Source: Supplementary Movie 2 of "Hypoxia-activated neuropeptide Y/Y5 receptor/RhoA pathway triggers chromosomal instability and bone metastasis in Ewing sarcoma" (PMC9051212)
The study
The authors study how low oxygen and NPY signalling through Y5R relate to chromosome content and metastasis in Ewing sarcoma. To look at the receptor in isolation, they put it into CHO-K1 cells (Chinese hamster ovary line), which normally express negligible NPY and NPY receptors.

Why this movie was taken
It follows early events after Y5R expression is switched on. Cells were transiently transfected with human Y5R fused to EGFP; EGFP marks cells that took up the construct. Imaging began 4 h after transfection, in fields chosen for EGFP-positive cells, and ran for 96 h in bright field and fluorescence; the clip may be only part of that. The two frames seen are a single greyscale panel that looks like transmitted light, with no visible labels, clock or scale bar. Frame interval and movie scale are not given. Cells expressing EGFP alone, Y1R-EGFP or Y2R-EGFP were filmed for comparison (not shown here).

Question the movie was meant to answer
How do cells expressing Y5R-EGFP behave over time, including any division, and what becomes of them?

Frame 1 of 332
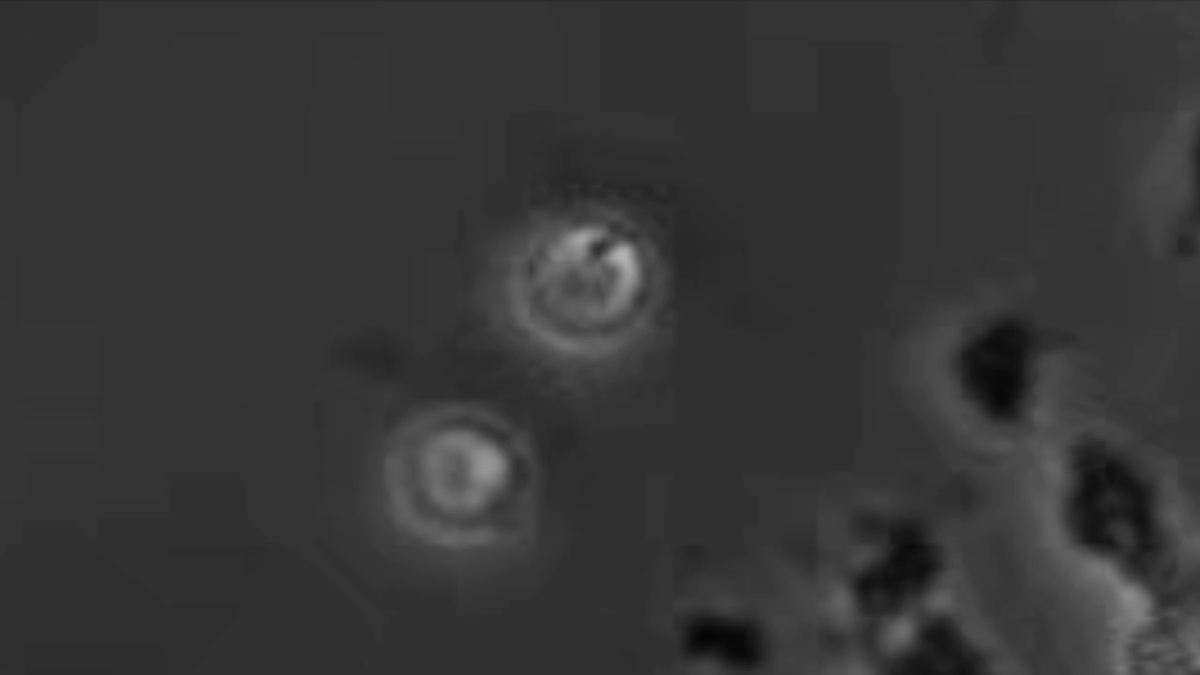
The cells here are CHO-K1, an adherent ovary line that normally spreads on its substrate, rounds up for mitosis, then divides by an actomyosin ring and flattens again. These cells normally make almost no NPY or NPY receptors, so transfection adds human Y5R-EGFP to a nearly blank background. In other systems Y5R couples to Gi/o proteins, lowering cAMP and feeding into growth and survival pathways. The experiment asks whether expressing the receptor changes how cells grow, divide and survive, including whether each division separates two daughters.

At the start, two cells sit rounded and apart from each other, each a compact body with a bright surrounding rim that fits a thick cell lifted off the substrate. Mitotic rounding could produce this, but so could weak attachment after transfection or early injury; I see no metaphase plate or furrow to favour division. They may be recent sisters, but one frame cannot show lineage. Nearby, other material forms dense, irregular clumps beside what looks like flatter, spread cytoplasm; the clumps are probably cells or dead remnants. EGFP cannot be read in this panel, so receptor expression in these two cells is only presumed from how fields were chosen. Whether they spread, divide or die will separate these possibilities.

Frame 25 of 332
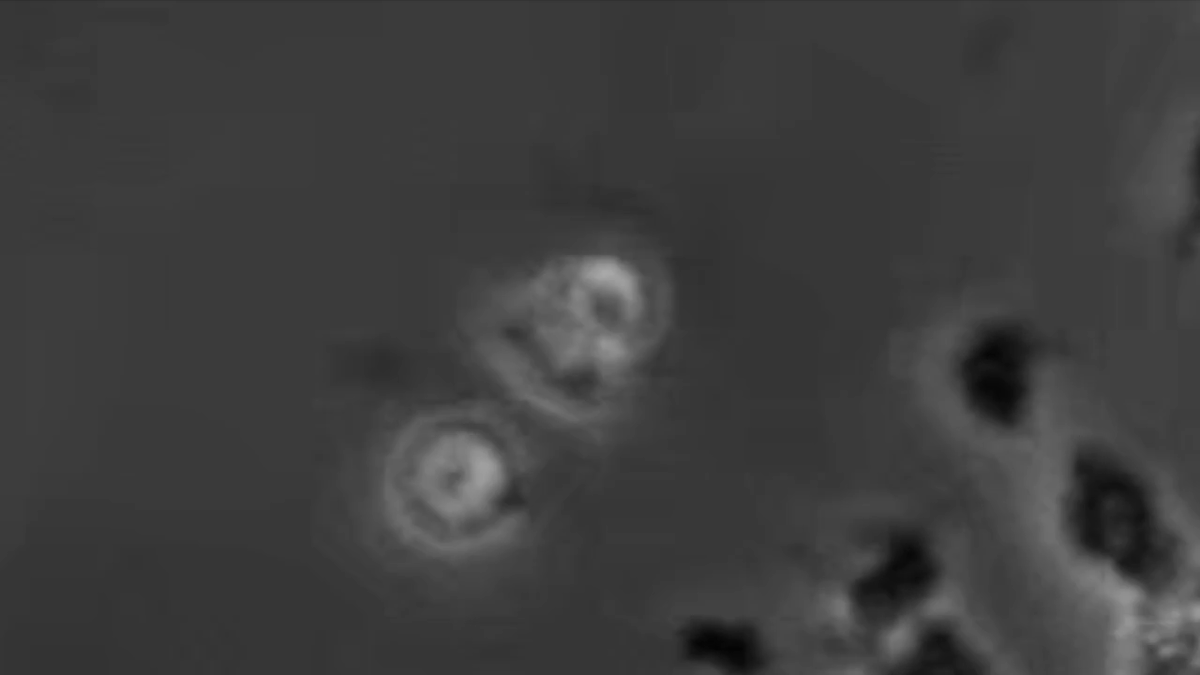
The upper cell gives up its round form and lengthens toward its neighbour by about a third in a single step at the end of the interval, after one intermediate view in which it is still round with rearranged contents. A compact rounded part with bright contents stays on the far side, while a broad, curved margin bulges out on the near side. The cell could be elongating and partitioning as it enters division, probably through actomyosin contraction around its middle. One-sided spreading driven by actin, a large bleb, or two stacked cells tipping apart would look similar. I see no metaphase plate or complete furrow, so the frames do not choose between these. Notches on both flanks would favour two compartments, whereas a margin that thins and persists would favour spreading.

The lower cell stays round, with only a small dark spot appearing at its edge on the side toward the clumps, so the two cells are not acting in step. The narrowed gap reflects the upper cell's extension, and nothing yet shows contact or attraction. The dense clumps hold their place, fitting inert remnants better than active cells, but granular material beside them shifts.

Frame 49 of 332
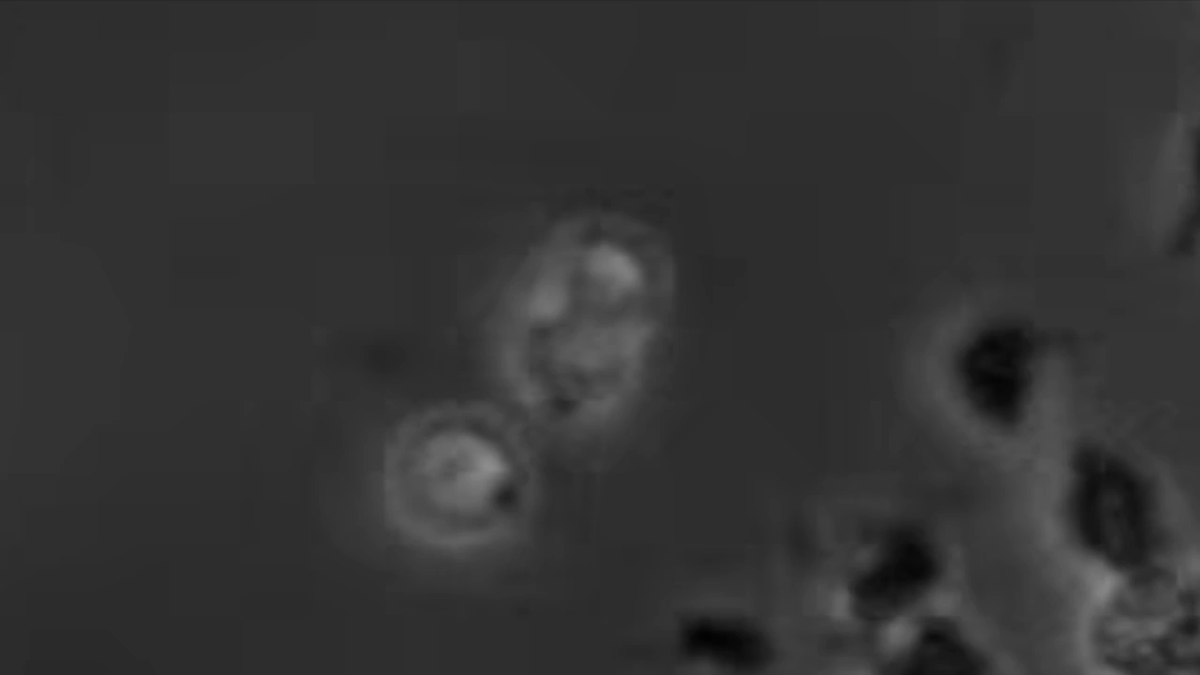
The upper cell begins to look two-lobed instead of settling into a flat, spread shape. In one step midway through the interval, the margin it had pushed toward its neighbour fills out into a wide, darker lobe with a steep bright rim. The far part becomes a smaller rounded body with its own curved margin, and bright shoulders mark both flanks where the two meet. This weakens simple spreading, which should give a thin sheet, and fits an early, unequal-looking division or two overlapping cells. A large bleb from a weakened cortex remains possible. At the end of the interval the outline narrows into an elongated oval with two bright masses toward its far end, and the boundary becomes harder to follow. The bright masses could be thick cytoplasm or vacuoles; they cannot be called separated chromosomes. The changes come in jumps between held images, so the pauses are not evidence of a resting cell.

The lower cell remains rounded, so it has neither spread nor divided. Beside the nearly unchanged dense clumps, a coarsely granular body changes outline at each new image, more like a restless cell at the edge of view than inert debris. Its receptor status is unknown.

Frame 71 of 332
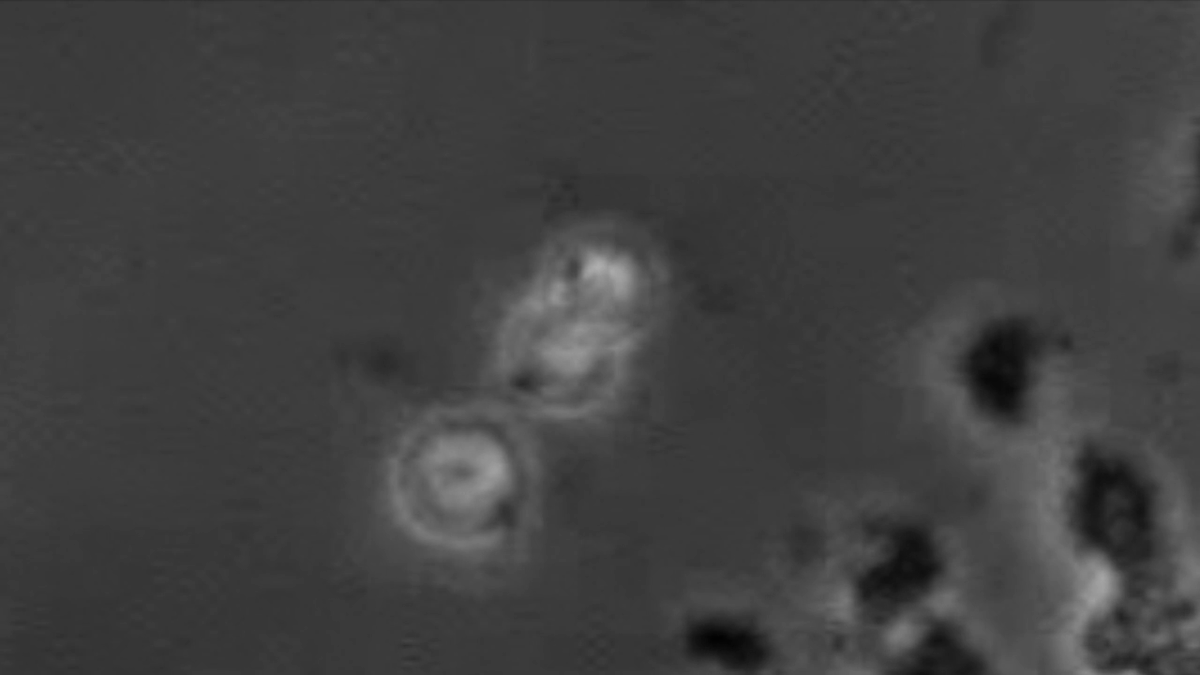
The upper cell's two compartments become clearer: in one step the oval resolves into two joined, rounded lobes with a shallow waist, each with its own bright interior and part of a curved rim. The bright shoulders seen earlier had already hinted at such a partition, so it has now appeared in more than one recorded image. This would fit cytokinesis, in which an actomyosin ring would be pinching the middle between two sets of chromosomes. The evidence is incomplete: I saw no metaphase plate or chromosome separation beforehand, and the lobes remain connected. Irregular cortical contraction, a large bleb or two overlapping cells could give the same outline. Deepening of the waist and lobes that stay apart would support division; merging back would suggest a failed furrow or a bleb. The true speed is unknown, and the whole field brightens then, so brightness alone says little.

The lower cell stays round and undivided, with only its interior slightly rearranged. The granular body near the clumps changes outline again.

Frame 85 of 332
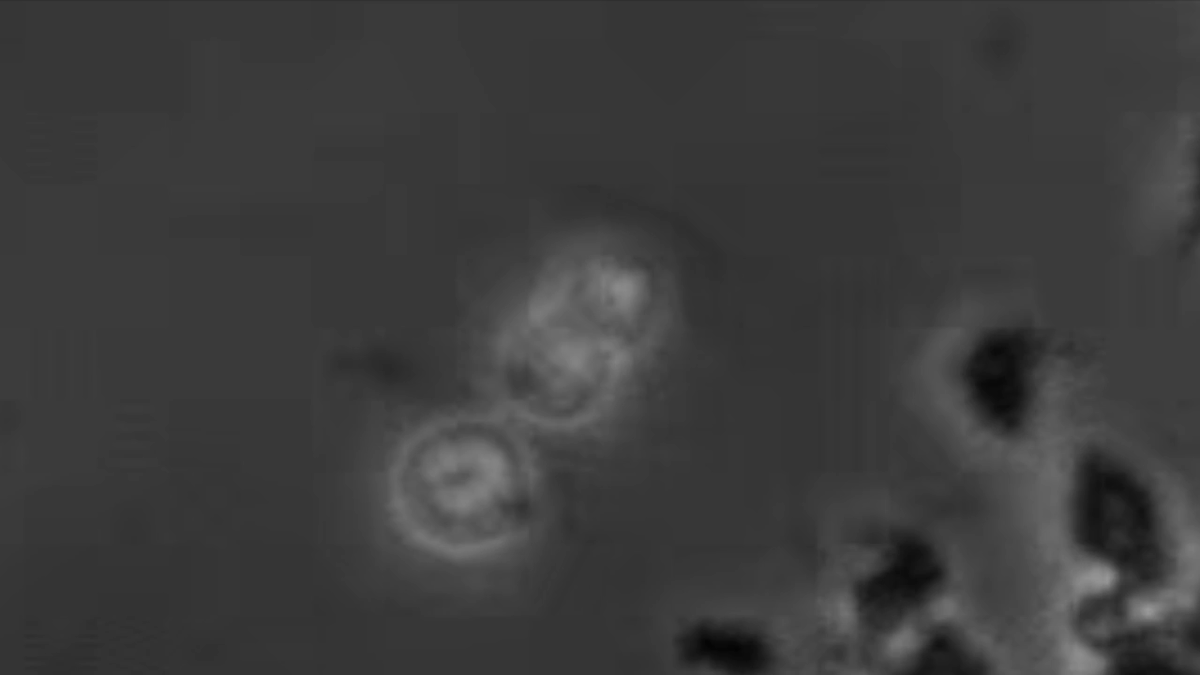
The upper cell holds its two-lobed form through this interval without completing a separation. The lobes stay joined, the waist does not clearly deepen, and the lobe nearer the other cell keeps a curved rim while the far lobe loses some contrast. Persistence argues against a brief bleb that quickly retracts. In a typical cytokinesis, though, the ring closes steadily and the daughters then flatten, and neither is visible here. The cell could have a slow or stalled furrow, or two daughters could remain pressed together; overlapping cells are also possible. Without visible chromosomes or an intercellular bridge, I cannot choose between these.

The lower cell remains round, its interior shifting only slightly within an intact rim, so it still neither divides nor spreads. Its edge lies very close to the nearer lobe, but nothing shows they have adhered. Beside the dense clumps, the granular material changes outline again, so its shape is a poor guide to detachment or death. Overall contrast changes too, so the dimmer lobe is not evidence of injury.

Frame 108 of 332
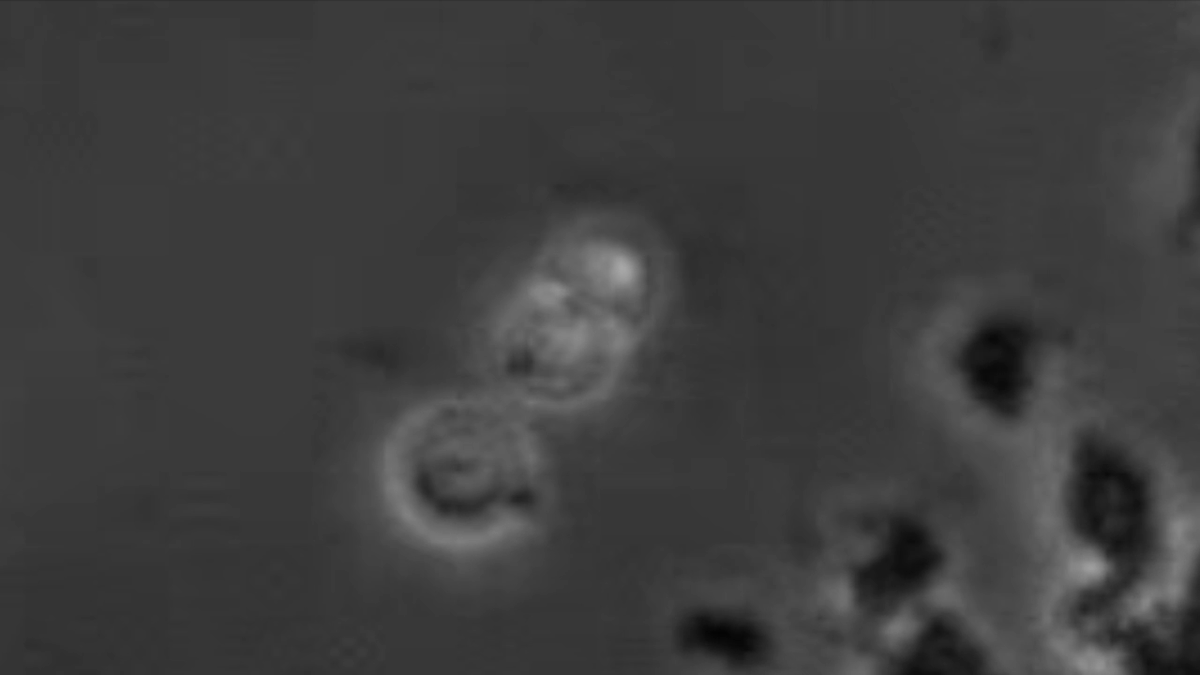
The lower cell abruptly loses much of its bright, refractile interior while remaining undivided. In one step midway through the interval, the brightness of its core above the surrounding medium falls by about 60%, a dark crescent appears along the side away from its neighbour, and its halo broadens. The dense clumps keep their contrast and the upper pair keeps its bright lobes, so a field-wide focus change cannot explain this. The cell may be losing contents through injury, thinning as it settles or attaches, or moving up or down alone. Its rounded outline persists, so it has not spread, and nothing resembles a metaphase plate or furrow.

In the same step, the upper pair of lobes becomes more sharply demarcated, with a compact bright mass in the far lobe and a clearer boundary at the waist. This slightly favours two compartments, either two pressed-together cells or an incomplete division, over one continuous body. The lobes neither separate nor merge, and the bright mass cannot be identified as chromatin.

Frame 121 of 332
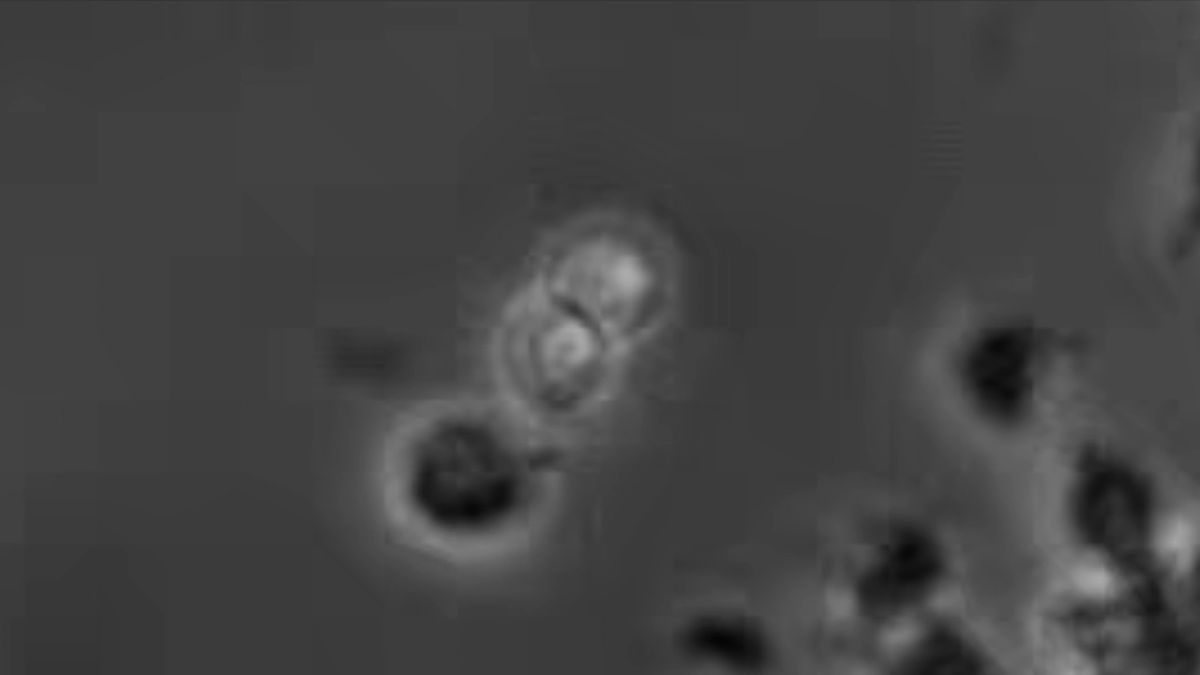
The lower cell keeps losing brightness until its interior is slightly darker than the medium. It darkens in two steps, early and at the end of the interval, inside a bright halo. Condensation by water loss would pack the contents more densely and should make the cell more refractile, so it explains this poorly. Leakage or thinning of the cytoplasm fits better: in other cell lines, dry mass and density fall around the onset of membrane leakage and caspase signals during death (PMC6994697). Flattening or a change in this cell's height could also darken it, but it does not spread. The dense clumps keep their contrast, so a field-wide focus shift is a poor explanation. The dark spot at its edge now stands out as a short stub, either a small protrusion or attached debris.

The upper pair gains a sharp dark boundary at the waist, and the nearer lobe now shows a bright centre within concentric outlines. This strengthens the case for two compartments, probably two cells pressed together or nearly divided, though overlap remains possible. The lobes stay in contact and neither flattens, so completed separation is still unproven. The bright centre could be a nucleus or a vacuole.

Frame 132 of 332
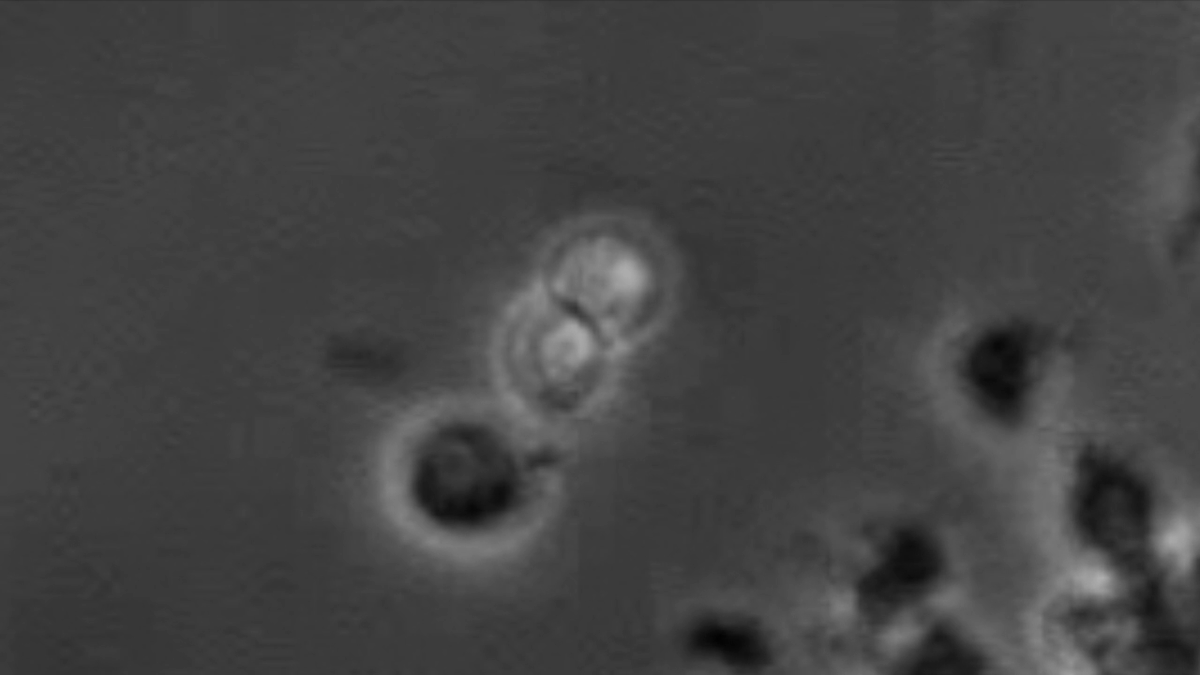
None of the cells visibly changes over this interval. The upper pair stays joined with the same dark boundary at its waist, and the lower cell stays round and dark inside its halo. The details sharpen slightly without any structure moving, so this is probably one recorded time point being held. The stillness therefore doesn't show that a furrow has stalled or that the cells are inactive.

The boundary remains the best evidence for two compartments, but it can't show whether cytoplasm still connects them. I gave the concentric outlines in the nearer lobe too much weight, since a thick, rounded cell can produce such rings optically. The lower cell's darkening also remains ambiguous: if it is dying, it should next bleb, shrink or break up, whereas a change in its height or thickness could reverse.

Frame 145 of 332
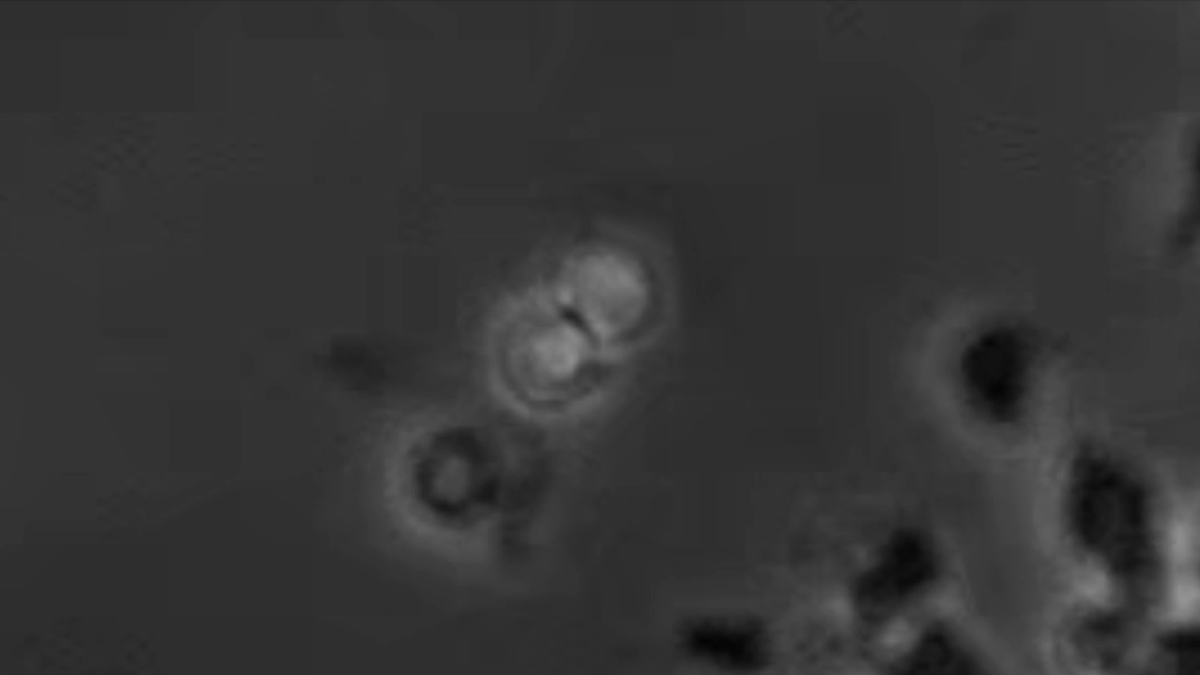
The lower cell bulges at one side: in one early step a dim, thin extension appears where its short stub had been, and its bright halo is lost along that edge. By the end the extension has become a fainter, curved flap. Coming just after the loss of refractile contents, this fits a bleb, where pressure lifts membrane off a weakened cortex, and therefore injury or early death. In other cells, blebbing precedes membrane rupture in both apoptotic and lytic death (PMC6994697). A thin actin-driven protrusion would look similar, and no permeability or caspase marker is shown. The main body becomes a somewhat smaller dark ring around a paler centre, with only a slight return of brightness. An extension arising at the stub makes attached debris a less likely explanation for it.

The upper two lobes stay pressed together. Late on, their interiors become smoother and the dark boundary at the waist stands out again, which supports two persisting compartments. They neither separate nor flatten, so completed division still cannot be claimed. The whole field dims, so their lower brightness says nothing about their health.

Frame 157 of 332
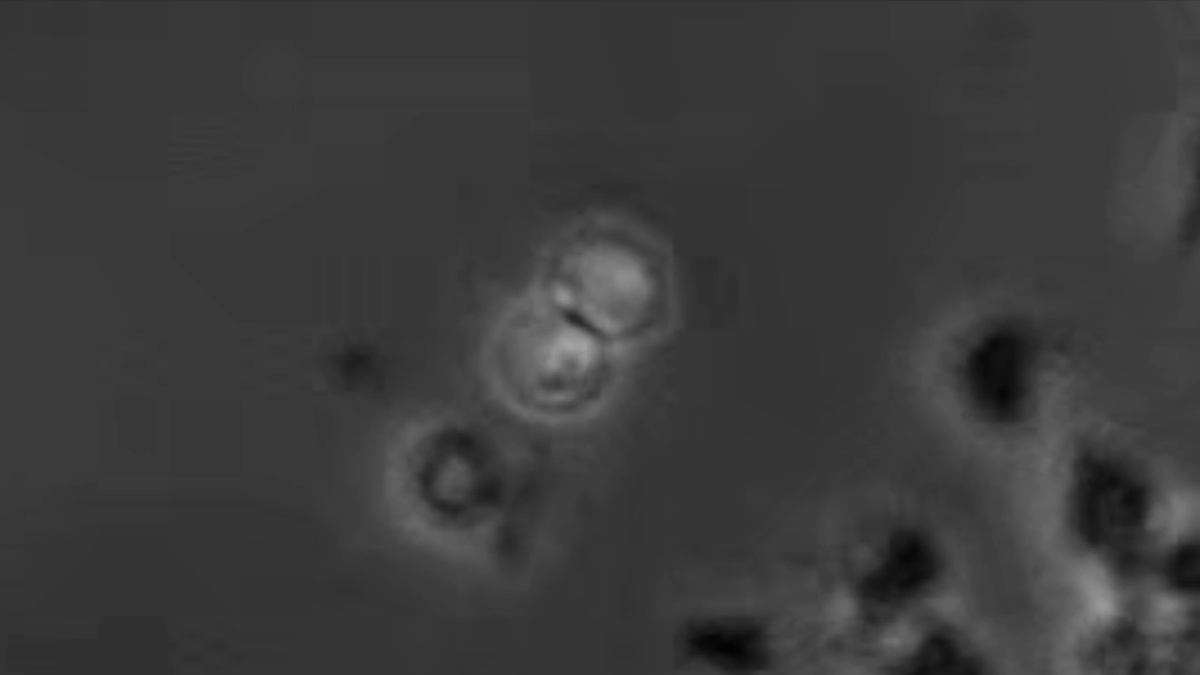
The upper two lobes look more like two separate rounded cells: in one step at the end of the interval, the far lobe fills out and gains a nearly complete rim of its own, while the boundary between them stays sharp. Two rims around one persistent boundary favour daughters pressed together, or two neighbouring cells, over a single body with a bleb. Neither lobe flattens, so adhesion probably remains weak, and a cytoplasmic bridge could still join them. The nearer lobe's smooth bright centre turns granular, with small dark spots that could be vesicles, vacuoles or rearranged organelles; they cannot be read as chromosomes.

The lower cell keeps its dark ring and paler centre while its side flap thins to a faint strand. Its core does not regain its former brightness, so a passing change in height is becoming less likely. The absence of further breakup neither shows death nor argues against it. Beside the largely stable clumps, a dark body is again visible at the margin, as one was around frame 109, and nearby bright material shifts. Mobile cells are therefore probably passing the edge of the view.

